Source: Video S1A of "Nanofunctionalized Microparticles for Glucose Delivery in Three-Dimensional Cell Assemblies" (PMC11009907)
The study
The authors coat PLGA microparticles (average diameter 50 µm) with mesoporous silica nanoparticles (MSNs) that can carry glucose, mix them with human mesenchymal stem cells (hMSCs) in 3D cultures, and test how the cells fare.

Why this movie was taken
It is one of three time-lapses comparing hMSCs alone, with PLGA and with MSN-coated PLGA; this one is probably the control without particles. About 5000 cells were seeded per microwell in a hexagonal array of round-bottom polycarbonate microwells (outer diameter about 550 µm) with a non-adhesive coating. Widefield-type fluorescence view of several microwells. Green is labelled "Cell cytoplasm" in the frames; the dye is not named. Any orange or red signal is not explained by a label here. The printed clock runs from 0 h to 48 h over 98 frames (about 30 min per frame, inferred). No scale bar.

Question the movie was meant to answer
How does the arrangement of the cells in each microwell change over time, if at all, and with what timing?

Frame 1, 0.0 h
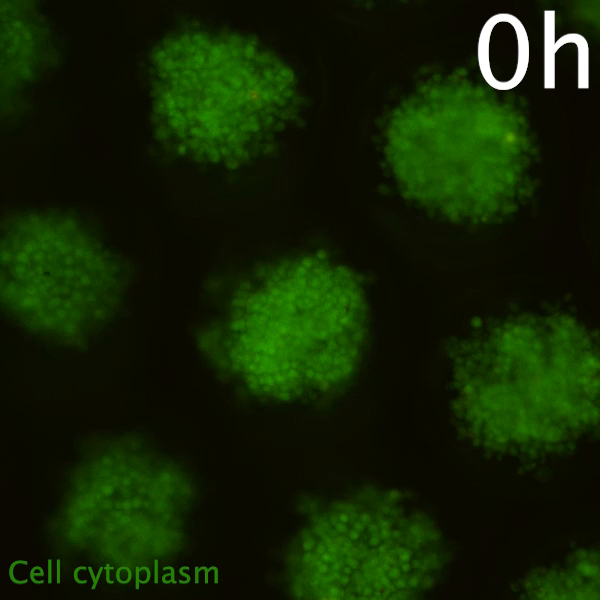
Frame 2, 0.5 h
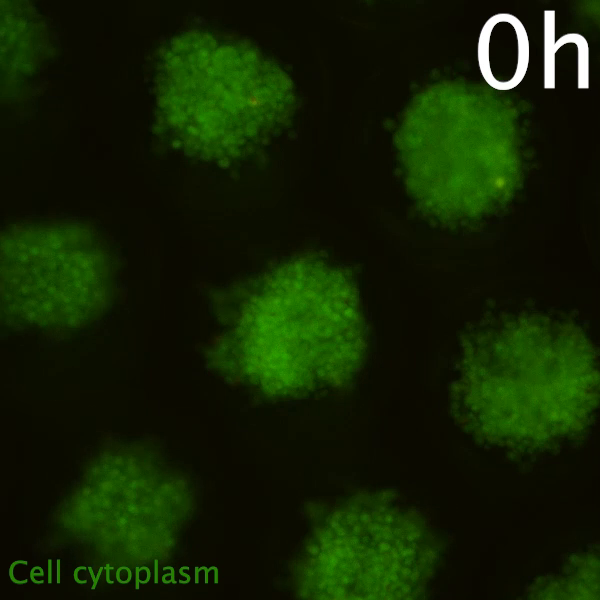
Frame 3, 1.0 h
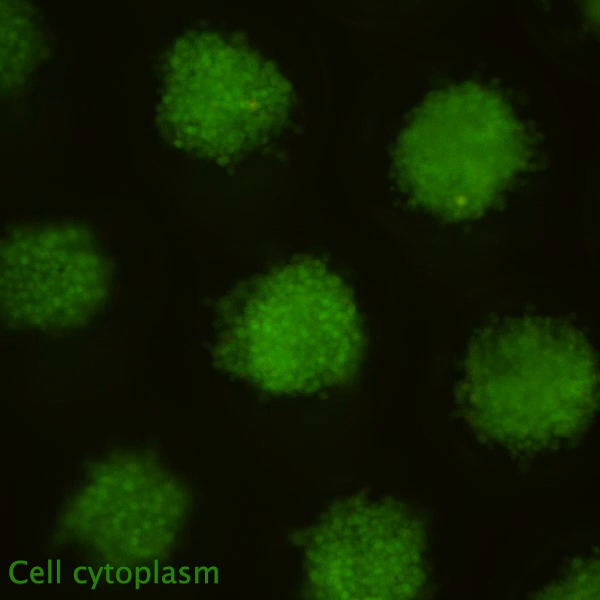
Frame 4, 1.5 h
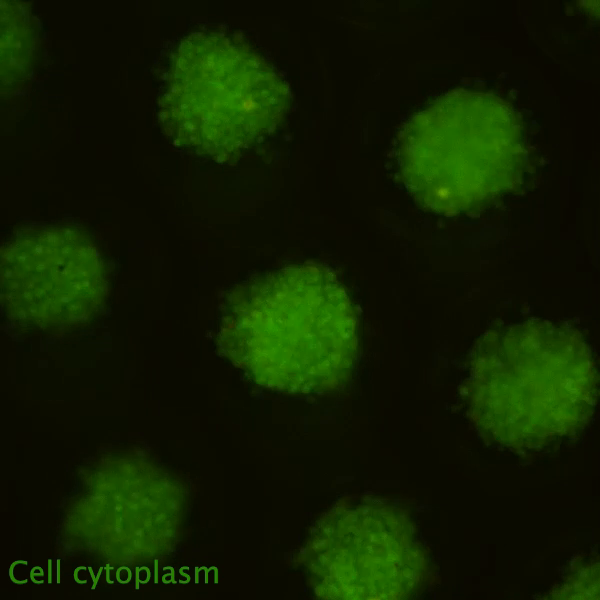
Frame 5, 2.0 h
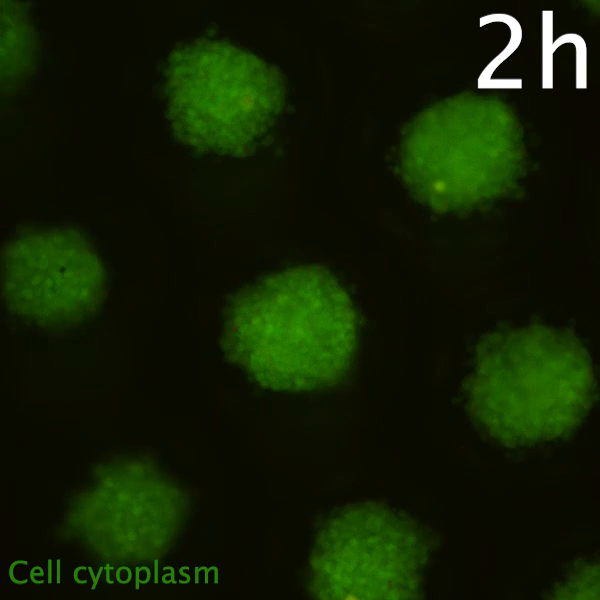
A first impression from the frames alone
Reversing rotation that accumulates to about one net turn in one direction. In the sampled frames the bright spot moves clockwise from the upper-right flank through the bottom (1 h) and lower left (2 h), steps back at 2.5 h, then reaches the left side by 8-10.5 h, the upper right by 13.5 h, steps back at 15-18 h, and continues through the right (21.5 h) to the bottom (23 h). The shortest-path sum is roughly one full turn or slightly more, with two clear reversals. The notes describe rocking, but not this directional bias. Purely random rocking could produce such a drift by chance. A persistent bias could also come from chiral or polarised surface-cell traction, an asymmetric body on a curved floor, or a steady local flow. Coherent rotation is known for some epithelial spheroids on matrix; its occurrence here on a non-adhesive wall is not explained by the background. Steps above 180 degrees between frames and out-of-plane rolling could hide or fake turns.

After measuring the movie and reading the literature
Cell balls turn, mostly without preferred direction
All 20 measured balls of stem cells in non-stick wells turned back and forth as whole bodies and slowed by the second day; the ball that first seemed biased is no more extreme than chance allows among 20, although one other ball later kept turning one way.

The missing test comes first: no fixed, inert or drug-treated aggregates were filmed, so what drives the turning is untested. One measurement also goes against a simple picture: one of 20 spheroids, not the one claimed, drifted steadily clockwise late on.

The first reader saw a bright spot in one stem-cell spheroid travel about once round clockwise, with reversals. That turn is real. The spot read in every frame and registration of the whole texture give the same steps; the only disagreement is at frame 12, where the spot finder picked another point. The net is 455-461 degrees by 23 h. Masking the spot, or using only core or rim, gives the same angles, so this spheroid turns as a rigid body.

The inferred bias is not supported. I measured 20 spheroids: seven here, seven with PLGA particles, six with coated particles. In 23 h the mean net turn is +18 degrees with a standard error of 35; 9 of 20 went clockwise. The claimed spheroid is the most extreme, p = 0.033 alone, but so large a turn arises in some well of 20 in 27% of sign-flip simulations. It reversed 14 times and gained nothing afterwards. Steps in the first 23 h have no detectable memory and squared angle grows about linearly with time, as in a random walk.

The exception is a PLGA spheroid that turned 290 degrees clockwise between 23 and 48 h (family-wise p 0.0001, or 0.002 in blocks); its beads line up when the images are turned back. It had gone the other way earlier. Steps in this later period show weak persistence overall. Lasting one-way turning can therefore occur, but no shared handedness is seen.

Heat alone is too weak in the first 12 h in 20 of 20 wells. A shared push from stage or flow should turn neighbours together; they are uncorrelated, and a common 10-degree component would have shown. Local forces remain, probably from cells; independent responses to jolts are not excluded. Turning is weaker in the last 12 h than the first in 20 of 20 wells, by more than half in 15; at 12-30 h, after the paper's 12 h aggregation period, it exceeds 10 degrees rms per half hour in 18 of 20.

The paper describes these movies as aggregation and compaction only. Rotation is known in fibroblast-microgel aggregates and non-adherent embryos and organoids. What is left as new is a set of rotation statistics for one cell type in one kind of well; my search was limited.

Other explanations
1) Chiral or persistent traction. For: one later-drifting well (1 of 20); weak late persistence; the claimed well's p 0.033 alone and lag-1 autocorrelation +0.17. Against: no shared handedness (11 of 20 wells clockwise over the whole movie, mean +31 +/- 40 deg); the drifting well went -120 deg in frames 1-47 and is not significant over the whole movie. About 10% for a real bias in the claimed well; below 5% for a shared handedness larger than about 70-90 deg per 23 h (twice the SE); smaller biases are untested. 2) Stage jolts or flow. For: repeated acquisition every 30 min; no shaking data. Against: step direction and size are uncorrelated between wells of a field (-0.004, null SD 0.017; -0.010, null SD 0.019); an injected common 10 deg signed component would give 0.17. Independent responses to a constant jolt remain possible. About 25% as main driver. 3) Thermal rotation: too small early in 20 of 20; late steps in quiet wells lie near the 5 deg grid, so it could suffice there. 4) Tracking artefact for the claimed turn: below 3% (mask, core/rim, closure). 5) Lopsided body settling on a curved floor, or neighbour contact with loose cells: could make single steps or a slow drift; untested.

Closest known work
Nearest: PMC13248798 (opened, passages), Cellular Snowballing: fibroblast-microgel aggregates translate and rotate, followed by the angle of a line between two microgels; the authors say that cells carried on the aggregate can induce localised oscillatory rotation. Same: aggregates turn during assembly, ascribed to cells. Differs: microgels, an unconfined dish, substrate-attached cells; no test of directional bias in the passages read. PMC10107647 (opened, passages): embryos and organoids that do not adhere can rotate in 3D during live imaging, treated as a nuisance. PMC7787963, PMC6023212, PMC10419262 (opened, passages): aggregation or spheroids in low-adhesion wells; no spheroid rotation in the passages. PMC9943890 (not opened): rotation of flat epithelial colonies. Left as new: per-well rotation statistics of hMSC spheroids in non-adhesive wells, their lack of coupling between neighbours, and their slowing over two days.

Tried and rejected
Bias in the claimed well: nominal p 0.033, lost over 20 wells. A first cutoff (NCC 0.45) dropped one real -55 deg step and inflated its net to 510 deg (7-well p 0.017, 20-well p 0.097); the cutoff was reset to 0.41, the wrong-well maximum. Against my reading: the drifting PLGA well (p 0.0001-0.002) and main-movie well 3 (p < 0.05) in frames 47-97, a z spread of 1.38 there instead of 1, and weak late persistence; the late window was tested after the claim, one of three windows. My earlier statement that turning stays near 20 deg until 36 h holds only pooled: 30-36 h is inflated by two wells (69 and 38 deg rms, the first with a jump back and forth that may be misregistration), and 5 of 20 wells turned more at 12-30 h than at first. Not tested: fixed or inhibited aggregates, faster imaging, rolling out of plane; core/rim rigidity was tested in one well only. Spheroid size does not predict step size (rho -0.23, p 0.32). Poor early registration: up to 7 of 46 steps dropped (main well 3).

